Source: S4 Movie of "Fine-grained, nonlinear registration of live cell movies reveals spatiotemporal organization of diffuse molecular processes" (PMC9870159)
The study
The authors develop an image registration method that maps every frame of a cell movie onto one reference frame of the same cell, so that signals can be followed over time at fixed subcellular positions while the cell changes shape. They apply it to diffuse proteins such as Profilin, which binds actin monomers.

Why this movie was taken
It compares two views of Profilin in one human U2OS osteosarcoma cell with endogenously SNAP-tagged Profilin, mNG-Actin and Halo-CAAX (membrane marker used for registration; not shown, nor is actin). The cell was treated with 25 µM Blebbistatin, a myosin II inhibitor, before imaging. Left: Profilin fluorescence (grey). Right: Profilin coherence (colour), the mean correlation between intensity time-series in each 3x3 pixel neighbourhood, over moving windows of 25 time points. The colour scale is not stated (presumably blue low, red high). The outline appears held to the reference shape, so it does not report real edge movement. Spinning-disk confocal, stated as 1 frame per 10 s; no clock or scale bar.

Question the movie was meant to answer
How do Profilin intensity and its local coherence compare across the cell and over time?

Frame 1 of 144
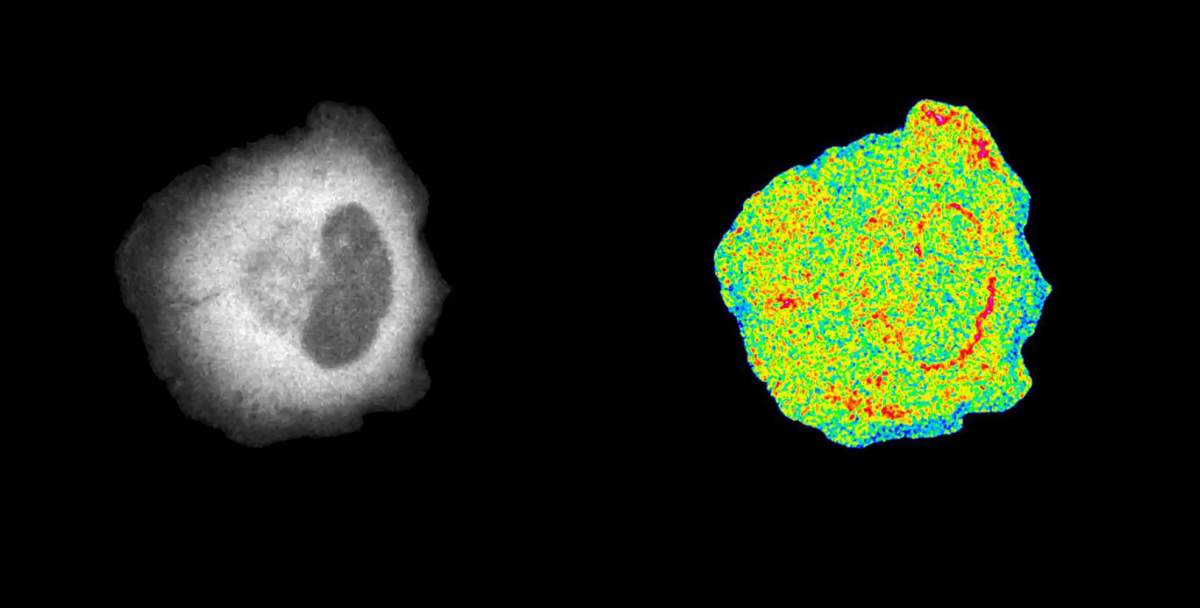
Profilin is a small cytosolic protein that binds actin monomers, exchanges their ADP for ATP and, with formins and Ena/VASP proteins, delivers them to growing barbed ends. It diffuses across a cell in seconds, so a snapshot mostly shows where cytosol is, and the experiment asks whether neighbouring sites nonetheless gain and lose Profilin together. Blebbistatin has inhibited myosin II, which should weaken contraction while leaving actin assembly possible.

Profilin now fills the thick perinuclear cytoplasm and fades toward the margin, probably because the lamella is thin and holds less cytosol in the optical section. The kidney-shaped nucleus contains about half as much; in other cells, exportin-6 carries Profilin-actin out of nuclei (PMC6694222). A mottled, slightly dimmer area in the nuclear indentation is probably where the Golgi and other organelles displace cytosol.

Coherence does not follow abundance: the bright cytoplasm is a mixed, intermediate mosaic, whereas a dim lobe of the margin near one nuclear pole and patches inside the opposite margin appear high, suggesting shared local fluctuations. This first map is grainy because its window can reach only forward, over roughly the first minute. Much of the extreme edge is low, where weak signal may let noise dominate. The high arc along the nuclear border could simply reflect slight nuclear movement sweeping a steep Profilin step across fixed positions.

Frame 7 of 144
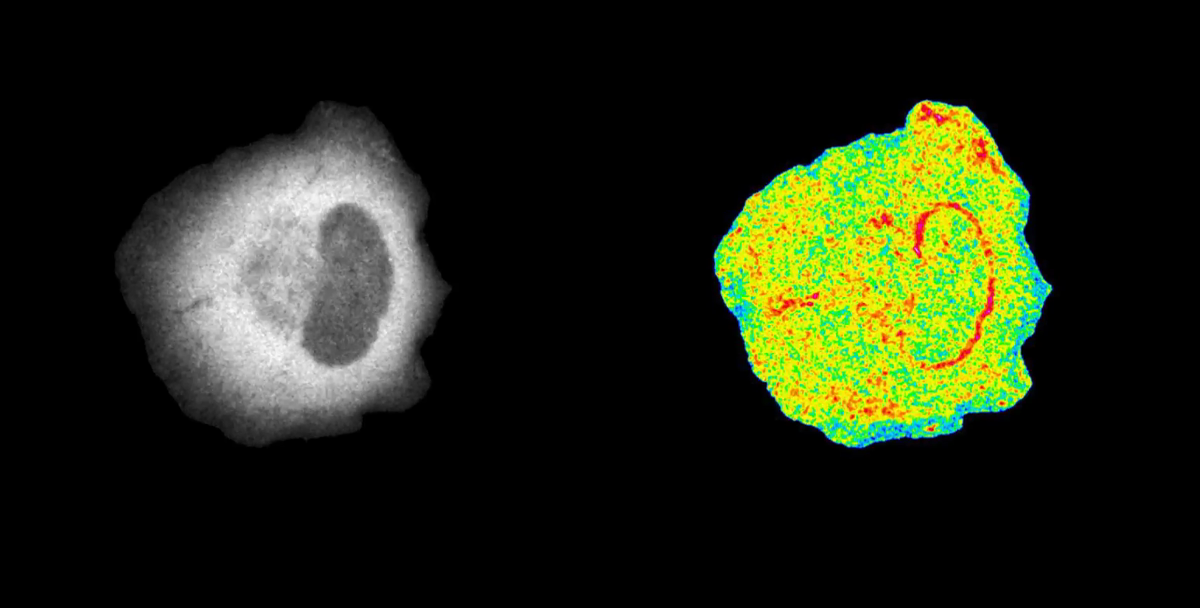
Profilin's bulk distribution is nearly unchanged over this minute, as expected for a protein that refills the cytosol continually, but the marginal lobe makes a local burst. A small Profilin-rich spot lights up inside the lobe's tip halfway through, about 30% above its usual level in that stretch of margin, and Profilin-rich patches then appear along the lobe's flank toward the convex side of the nucleus. Both places are coherent, so there coherence reports shared rises in Profilin and not an organelle boundary. A small membrane ruffle, thicker and richer in cytosol, or Profilin recruited to new actin could produce this; without the actin signal the two cannot be separated.

The high nuclear rim, broken at first, comes to follow most of the border: the stretch beside the indentation strengthens abruptly about halfway through, and the gap on the opposite side fills. With the nuclear outline shifting slightly, this supports the idea that a moving Profilin step makes neighbouring sites rise or fall together.

A narrow Profilin-poor slit in the cytoplasm away from the nucleus carries a coherent streak, probably because an organelle or membrane fold shifted there and displaced cytosol. A patch at the edge of the mottled organelle area may have the same cause. The whole map also becomes smoother, partly because more time points enter its window.

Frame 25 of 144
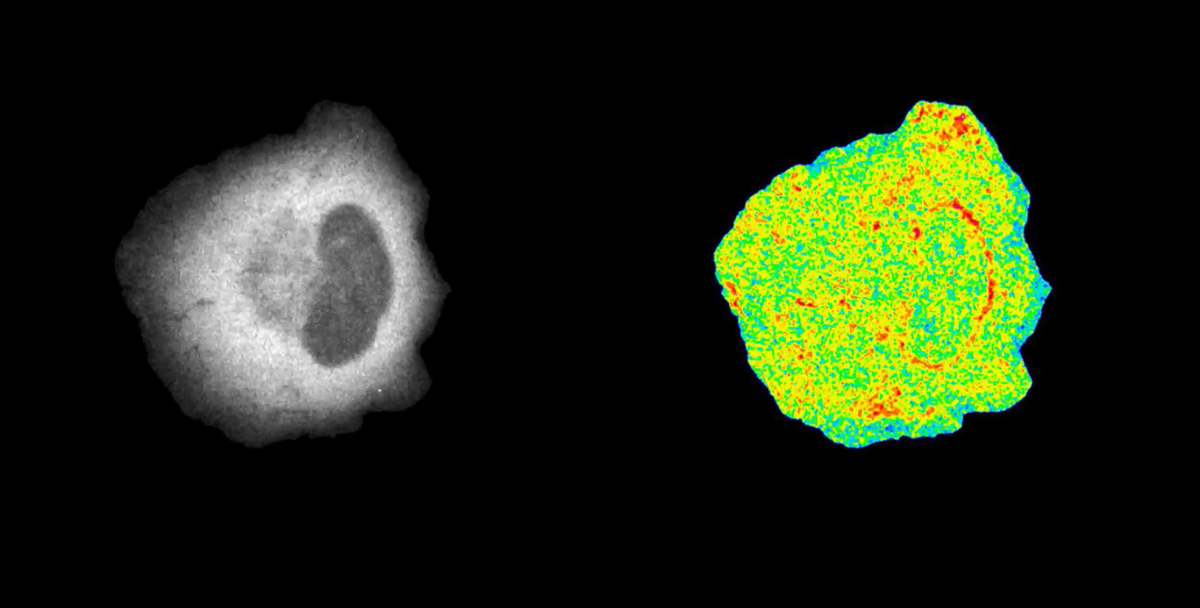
Profilin keeps the same cytoplasm-rich, nucleus-poor distribution over these three minutes, while its margin stays restless. At the start the Profilin-rich patch on the lobe's flank becomes a thin ridge parallel to the edge and slides on toward the convex side, then disappears within about half a minute; brief bright spots follow elsewhere on the margin. Such a short-lived, moving ridge resembles a ruffle. The lobe's coherence fades after the ridge has gone and returns at a slightly different site, where Profilin again brightens faintly late in the interval.

Coherence also falls around organelles. The nuclear rim weakens quickly at first, almost disappears beside the indentation, then partly strengthens along the convex side. The nuclear border remains a steep Profilin step throughout, so the rim probably reports how much that border moved within the window, with an earlier, larger shift now dropping out. The cytoplasmic slit supports this: it persists while its coherent streak fragments, suggesting that coherence marks displacement, not exclusion itself.

A small, round Profilin-poor body appears briefly at the coherent patch beside the organelle area, then is gone, consistent with a vacuole or large vesicle crossing the section. The patch inside the margin opposite the lobe persists.

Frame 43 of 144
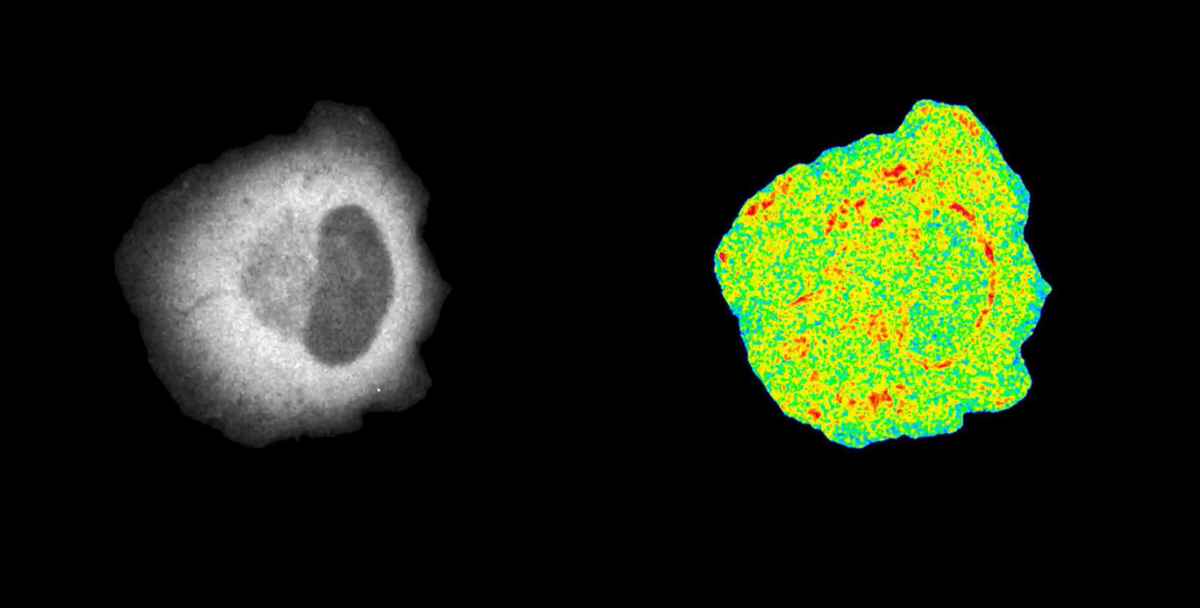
The lobe produces a second Profilin burst early in these three minutes, about a quarter above its usual level for half a minute, and its coherence fades in the second half once that burst has passed. A new coherent patch then appears abruptly at the margin far from the nucleus, where a thin Profilin-rich ridge shows just inside the edge by the end. Another stretch, between the far margin and the one opposite the lobe, also brightens. These marginal sites therefore report brief gains of Profilin, by ruffling or by recruitment to actin, although local thickness and registration could contribute.

The nucleus changes shape gradually: its indentation becomes shallower throughout the interval, so nucleus and organelle area are still adjusting despite myosin II inhibition. The rim weakens and then strengthens on the convex side, yet stays patchy along the indentation. Border movement alone therefore does not set coherence; the smaller Profilin step against the organelle area probably matters too.

The cytoplasmic slit lengthens and curves toward the organelle area as its coherent streak re-forms, reinforcing the displacement explanation. A growing patch between the marginal lobe and nucleus ends near small Profilin-poor spots, probably vesicles, and a coherent arc appears late along the organelle border.

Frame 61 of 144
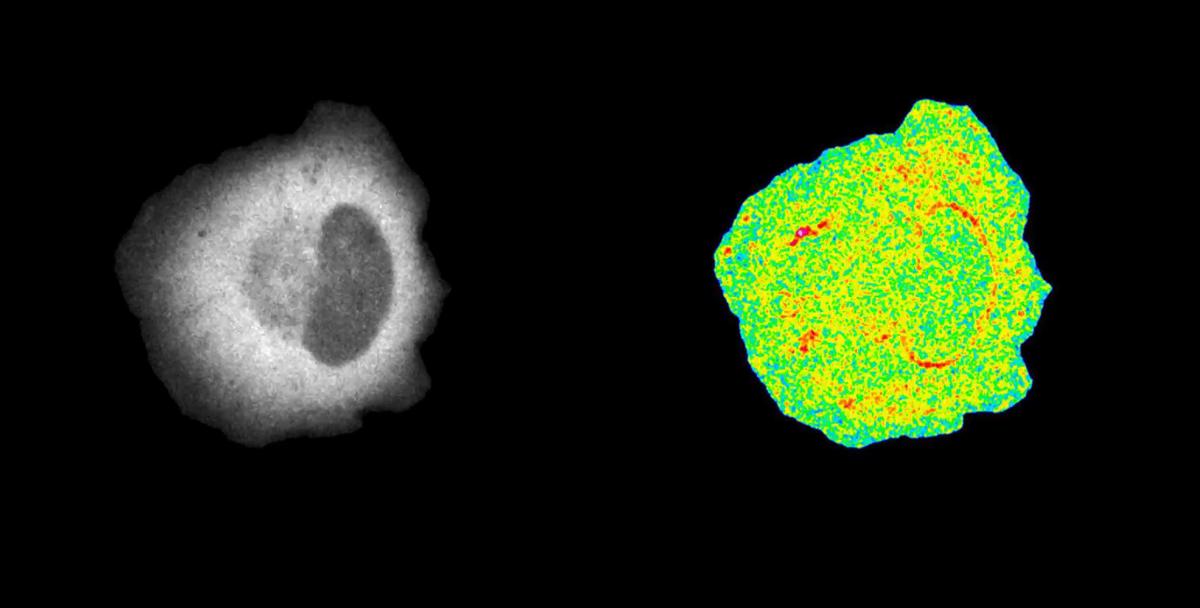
A vesicle-like body is now crossing the cytoplasm, and it gives a clear link between local Profilin coherence and displaced cytosol. The small Profilin-poor body moves from above the organelle area toward the far margin, lingering before a fast outward run of about half a minute late in the interval. The nearby coherent patch stretches along this route, and its strongest point ends at the body. Coherence rises at that outer site before the body is seen there, as expected if each map also includes later time points.

The far margin has a different kind of event: Profilin there rises by about a fifth for roughly a minute early on, as a patchy, ridge-like brightening inside the edge, then returns to its usual level. The coherent patch at the same place fades shortly afterwards. A passing ruffle or local recruitment fits better than an organelle, which would exclude Profilin.

The slit fades but outlasts its coherent streak, again separating exclusion from displacement. The nuclear rim becomes more continuous around the poles and convex side, then thins along that side; the nuclear shape changes little, so small border shifts probably suffice. A faint Profilin-poor streak near the patch inside the margin opposite the lobe makes an organelle explanation plausible there.

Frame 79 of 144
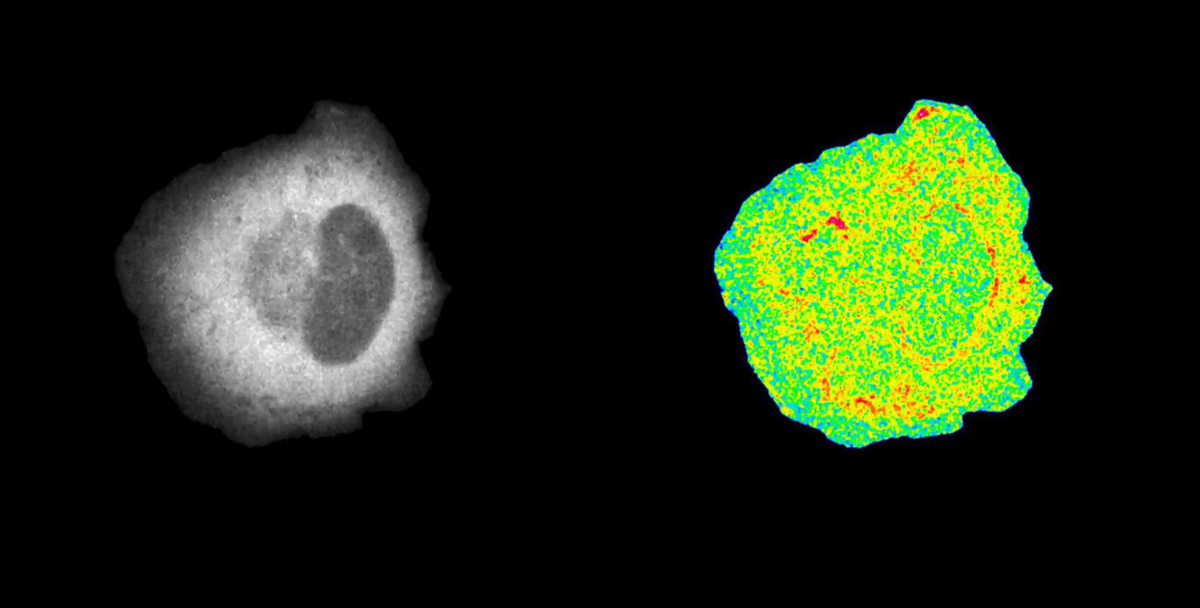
The vesicle-like body reverses and travels back toward the organelle area, and Profilin coherence again follows its path. It lingers at the outer site, creeps inward and then runs faster late in the interval. A second coherent patch forms at its later position before it is seen there, then strengthens as the outer patch shrinks, which supports both the displacement explanation and a window that includes later time points. The back-and-forth run would suit opposing microtubule motors, though no track is visible.

The lobe tip becomes coherent as a small Profilin-rich spot flickers there in the second half, so this coherence again marks local gains of Profilin. Opposite it, coherence sharpens into streaks where Profilin-poor spots become visible, favouring organelle movement there.

In the second half, faint Profilin-containing flaps also appear outside the mapped edge. Each lasts about one frame, but successive ones lie further along the margin, from the far side toward the margin opposite the lobe. A protrusion travelling along the edge could do this; so could a registration error that drifts along the outline.

The nuclear rim first strengthens near the lobe-side pole, then breaks down to a short convex segment, probably as larger border shifts leave the window.

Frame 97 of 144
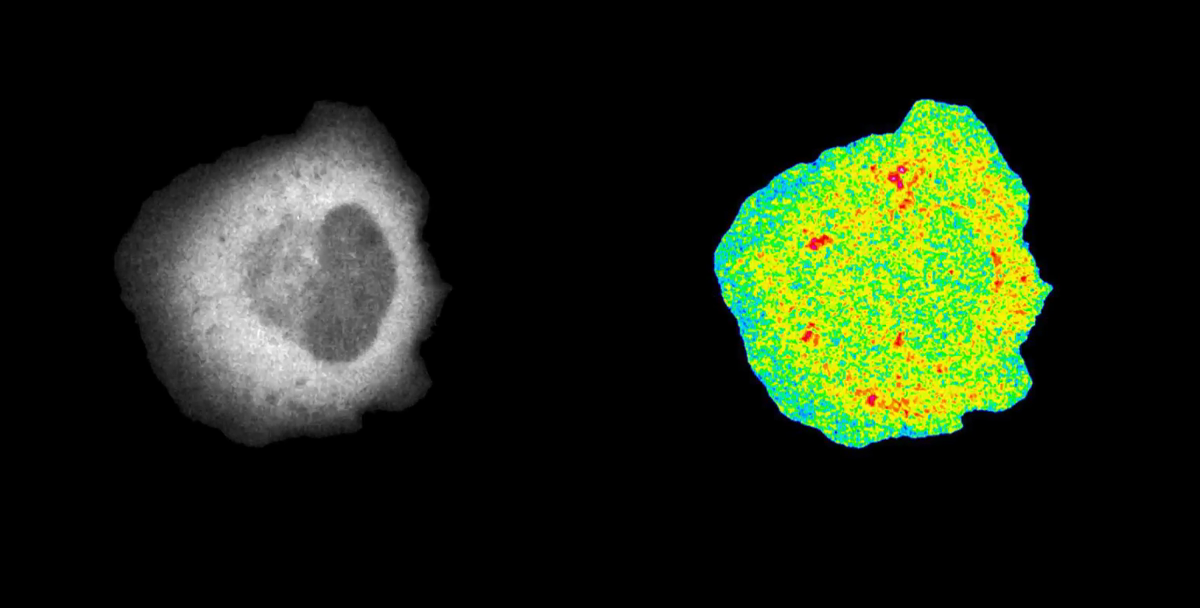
The organelle area begins to spread toward the nuclear pole opposite the lobe, and Profilin coherence rises where it displaces cytosol. A bright cytoplasmic notch between organelles and nucleus starts to dim late in the interval and has lost about a tenth of its Profilin signal by the end, so it is only partly filled. A coherent spot at the notch strengthens from midway, as expected if Profilin falls together across neighbouring sites. With myosin II inhibited, microtubule motors or slow nuclear and organelle settling are plausible drivers.

The nucleus also widens slightly, and its Profilin rises relative to the cytoplasm. Flattening of the nucleus, a drifting optical section or a change in transport could each do this.

Elsewhere, strong coherence increasingly coincides with small Profilin-poor bodies, probably vesicles. The travelling body's patch shifts outward again, and a body sits there at the end. Others lie at the patches near the lobe base, in the cytoplasm on the far side of the organelle area, and inside the margin opposite the lobe.

The nuclear rim briefly becomes more continuous, then breaks down to a short convex segment. The lobe tip loses its coherence abruptly before midway, about a minute after its last Profilin-rich flicker, so that coherence reflected brief events held in overlapping windows, not sustained protrusive activity.

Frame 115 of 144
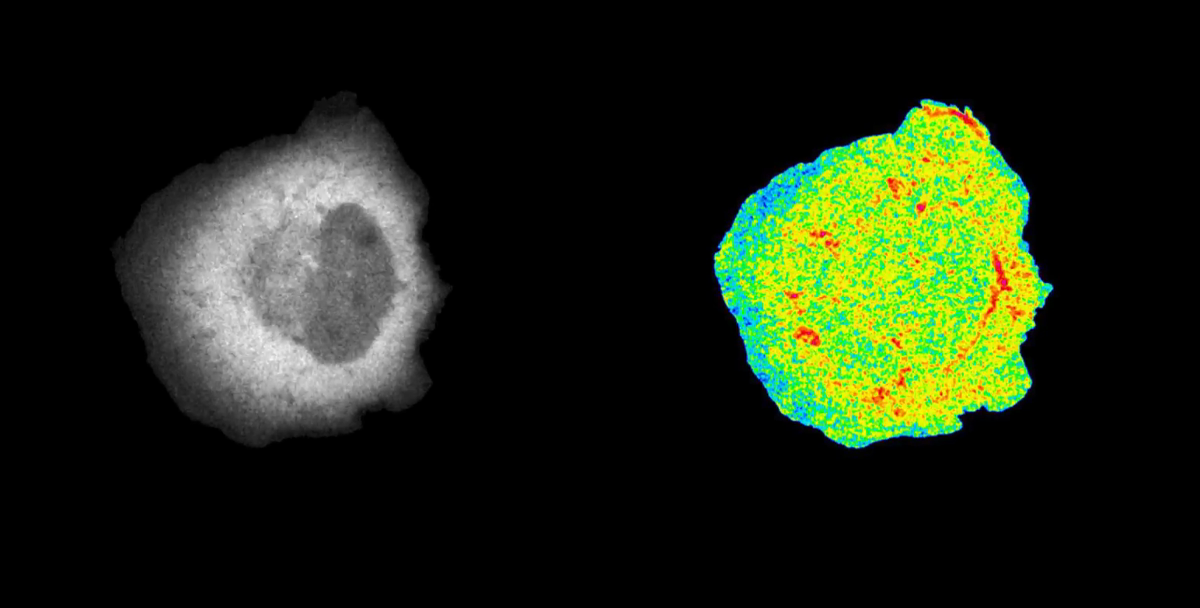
The nucleus continues to widen and its convex border edges toward the nearby cell margin, and Profilin coherence rises where it meets the cytoplasm. The rim strengthens about midway, then lengthens toward the pole opposite the lobe. Its strongest point lies where a small Profilin-poor bump appears on the border late, either a nuclear bleb or an adjoining vesicle. Nuclear Profilin keeps rising relative to cytoplasm, so the nuclear step becomes shallower even as its rim becomes more coherent: border movement matters more than contrast. A Profilin-poor spot inside the nucleus, probably a nucleolus, carries no coherent patch.

Small organelles behave similarly: a coherent spot beside the lobe-side pole precedes a Profilin-poor body there, while another appears as a thin Profilin-poor streak crosses the cytoplasm beyond the organelle area. The notch goes on filling, and a small Profilin-poor body begins to show there late, although its coherent spot weakens.

The lobe tip becomes coherent abruptly after midway, about a minute before a faint strip of Profilin appears past the mapped edge. A short protrusion or an outward registration error could explain both.

The far margin's low-coherence zone broadens although its Profilin level holds nearly steady. The shared flickers there have become smaller, leaving noise to dominate, as if marginal ruffling or recruitment has quietened.

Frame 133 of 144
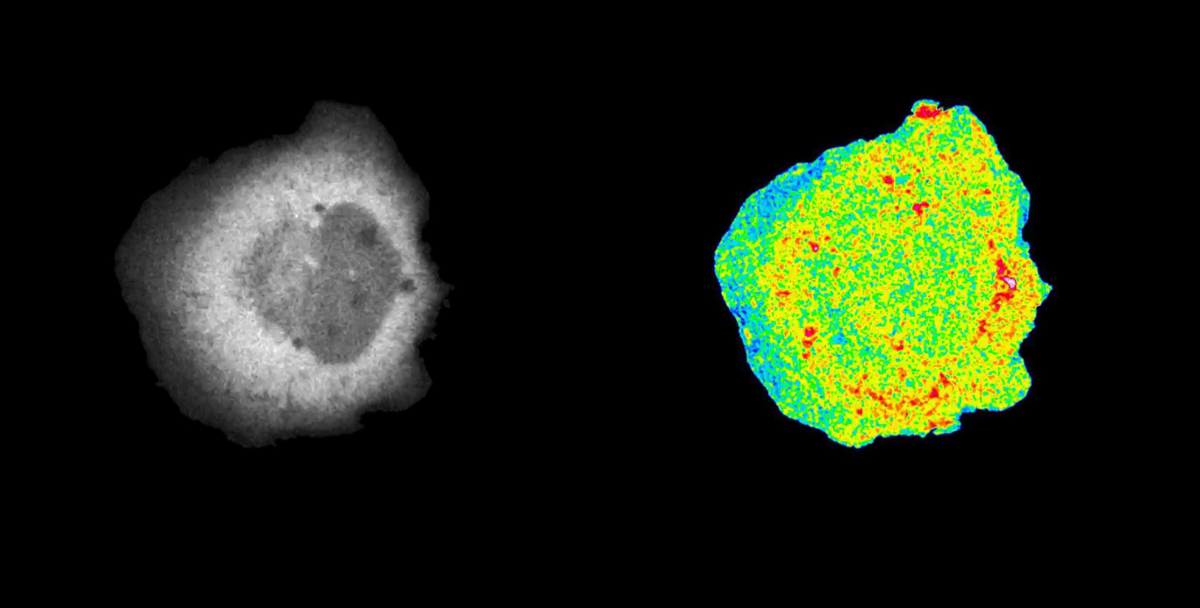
A Profilin-poor body now stands out against the nucleus's convex side, sharpening from the faint bump over the first two thirds and then staying nearly in place. It becomes darker than the nucleus, so a vesicle or vacuole now fits better than the nuclear bleb I also offered. The strongest coherence in the cell, apparently at the top of the scale, develops here early, as neighbouring sites lose Profilin together. The nuclear border also bulges toward the body and becomes more angular, perhaps through contact, while nuclear Profilin continues to rise relative to cytoplasm.

Similar bodies sharpen at the lobe-side pole and the organelle border, each with a coherent spot, although the organelle-border spot later weakens while its body remains. The long convex rim breaks up late, probably as earlier border shifts leave the window.

At the lobe tip, faint, ragged flaps of Profilin appear past the mapped edge several times, and the tip just inside them dims in the same frames. This outward displacement, a brief protrusion or a registration error, accounts for the strong coherence that concentrates there, without implying local Profilin recruitment. Single-frame flaps also appear at the far margin and opposite the lobe. Inside the latter margin, coherence spreads into a broader, streaky band, probably from many small organelle movements.

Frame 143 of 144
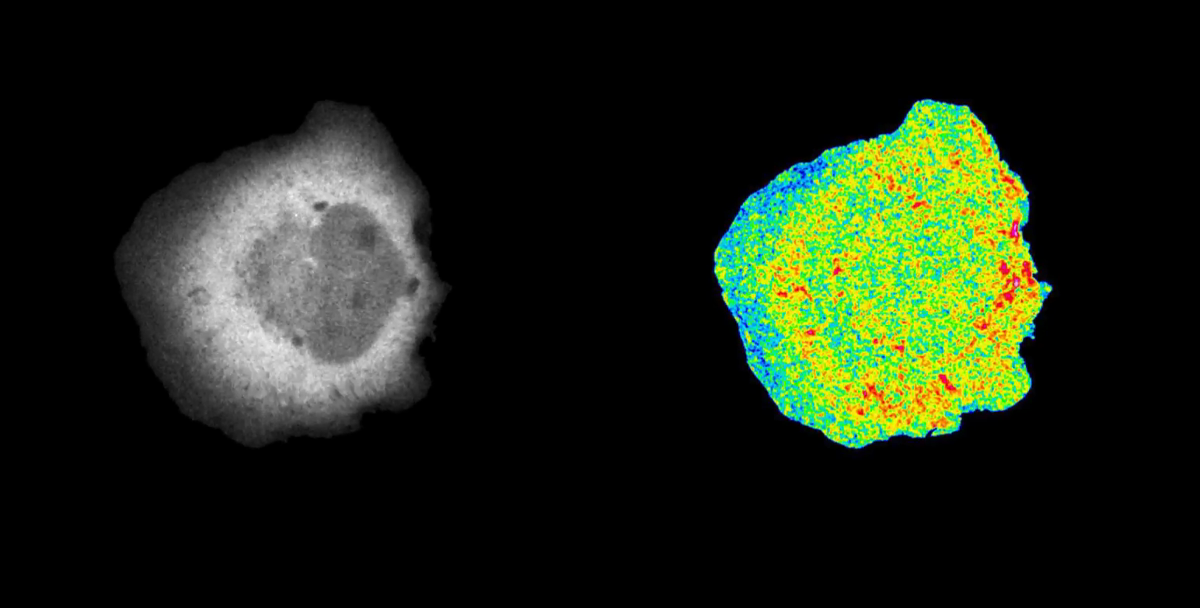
The Profilin-poor body beside the nucleus's convex side now shifts slightly toward the nearby cell margin and becomes more oval, and the nuclear border follows it outward. Coherence there stays at the top of the scale but over a shrinking area, probably as its earlier displacement leaves the window. The body at the lobe-side pole also elongates; its coherent spot narrows and peaks midway, then weakens though the body remains.

The margin near the convex side becomes a new coherent site early on and strengthens. In the following frames a faint flap of Profilin past the mapped edge moves from the lobe's flank along the margin to this side, and Profilin just inside dims as it passes. Another flap moves along the margin opposite the lobe over about 20 seconds. Laterally travelling protrusions could do this, as could a drifting registration error; in either case the edge image is displaced, so this new coherence cannot be read as actin assembly.

The lobe tip loses coherence abruptly, about a minute after the last flap there, again fitting one episode passing through the window. In the far cytoplasm, a small ring-like structure, probably a vesicle, emerges near existing coherent spots.

Overall, abundance mainly reflects cytosol, while the strongest coherence now mostly marks moving boundaries; neither isolates actin assembly here.

